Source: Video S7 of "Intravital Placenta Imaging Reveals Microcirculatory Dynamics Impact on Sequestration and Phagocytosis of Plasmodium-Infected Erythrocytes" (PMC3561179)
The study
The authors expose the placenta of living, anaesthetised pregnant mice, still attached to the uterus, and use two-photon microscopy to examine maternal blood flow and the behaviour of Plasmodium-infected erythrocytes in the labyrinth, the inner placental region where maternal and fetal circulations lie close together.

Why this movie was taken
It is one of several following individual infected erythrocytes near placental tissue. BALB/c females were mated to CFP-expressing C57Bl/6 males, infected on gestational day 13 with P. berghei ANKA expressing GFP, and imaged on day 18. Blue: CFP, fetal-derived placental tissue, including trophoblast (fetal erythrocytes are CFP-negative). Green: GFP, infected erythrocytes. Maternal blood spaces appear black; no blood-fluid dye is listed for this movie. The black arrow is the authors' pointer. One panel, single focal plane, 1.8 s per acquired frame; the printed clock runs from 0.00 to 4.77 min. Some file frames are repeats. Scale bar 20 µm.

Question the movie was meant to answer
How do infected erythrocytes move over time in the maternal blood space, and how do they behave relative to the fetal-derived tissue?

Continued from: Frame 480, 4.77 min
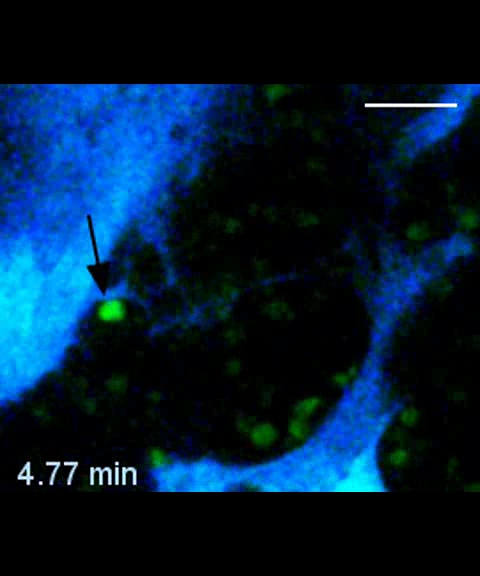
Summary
In the labyrinth, maternal blood percolates between trabeculae lined by fetal trophoblast rather than maternal endothelium [PMC8301892], and infected erythrocytes, which cannot crawl, report its flow. That flow was patchy throughout. Across the slender trabecula, infected cells travelled at roughly 0.5–5 µm/s and were almost never in the same place in two scans. On its recess-facing side they crept, paused and restarted together. A group in the recess kept its arrangement from 0.00 to about 3.3 min, dimming and partly returning in step with the fetal tissue beside it. A cell in open space, well clear of visible tissue, also held position for more than 3.5 min.

One infected erythrocyte, probably the one that met the other trabecula's tip at 0.06 min, slid under it and along trophoblast at about 0.4–0.5 µm/s until 0.99 min. It entered the arrowed bay by 1.44 min as flow fell to about 0.3 µm/s. From 1.74 min it lagged behind its neighbours, with about 3 µm of dark space still separating it from visible trophoblast. It then crept inward at about 0.04 µm/s, appeared to touch the margin by about 3.4 min, and remained there at 4.77 min, slipping less than 1 µm. Slack flow probably delivered it to the wall; whether a bond then held it is unresolved.

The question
The movie answers this partly. It clearly shows that infected erythrocytes drift with local maternal flow, often slide along trophoblast and leave, and stand still where blood is nearly still, with or without visible contact. The bay cell shows several of these behaviours: it slides in contact at 0.72–0.99 min, stands about 4 µm clear of the margin at 1.59 min and about 1 µm clear at 2.85 min, and apparently touches trophoblast from about 3.4 min. Its retention for about 3 min is clear, and a faint infected cell about 16 µm away drifted some 11 µm between 3.03 and 4.77 min without it being carried off. Receptor-mediated adhesion is not shown, because retention began before visible contact, no tracer marks flow inside the bay and no strong flow tested its hold. A single plane also hides contacts above and below, and that plane changed: the other trabecula's CFP fell to about a quarter of its starting level while the large tissue mass barely dimmed, so depth drift or thinning of the trophoblast may alter apparent gaps. Uninfected erythrocytes are invisible.

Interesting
1. Flow differs across one slender trabecula, and cells at several distances from the wall slow together (1.20, 1.59–1.74 min). Separate feeding paths or partial downstream blockage could explain this. I am confident of the difference, not its cause. Another movie of this study, with labelled plasma, likewise marks stationary infected cells in a low-flow space. Volumetric imaging with a plasma dye, in infected and uninfected dams, would test it.

2. The bay may trap cells hydrodynamically before they touch trophoblast, giving weak ligands time to bind. This is moderately likely for one cell. Labelled uninfected erythrocytes or inert beads should also accumulate there if geometry suffices; blocking candidate receptors such as chondroitin sulfate A should shorten only adhesive dwell times.

3. Faint GFP appears within pockets of fetal tissue from about 0.5 min; near the arrow it lasts beyond 2 min, and in one near the trabecula's end it stays to the end of the movie. These may be narrow maternal channels holding infected cells, or trophoblast may have taken up parasite material, as cultured mouse trophoblasts do with *P. berghei*-infected erythrocytes [PMC6305765]. My confidence is low because focus shifts. Z-stacks with a maternal plasma dye, then electron microscopy or lysosomal staining, would separate these.

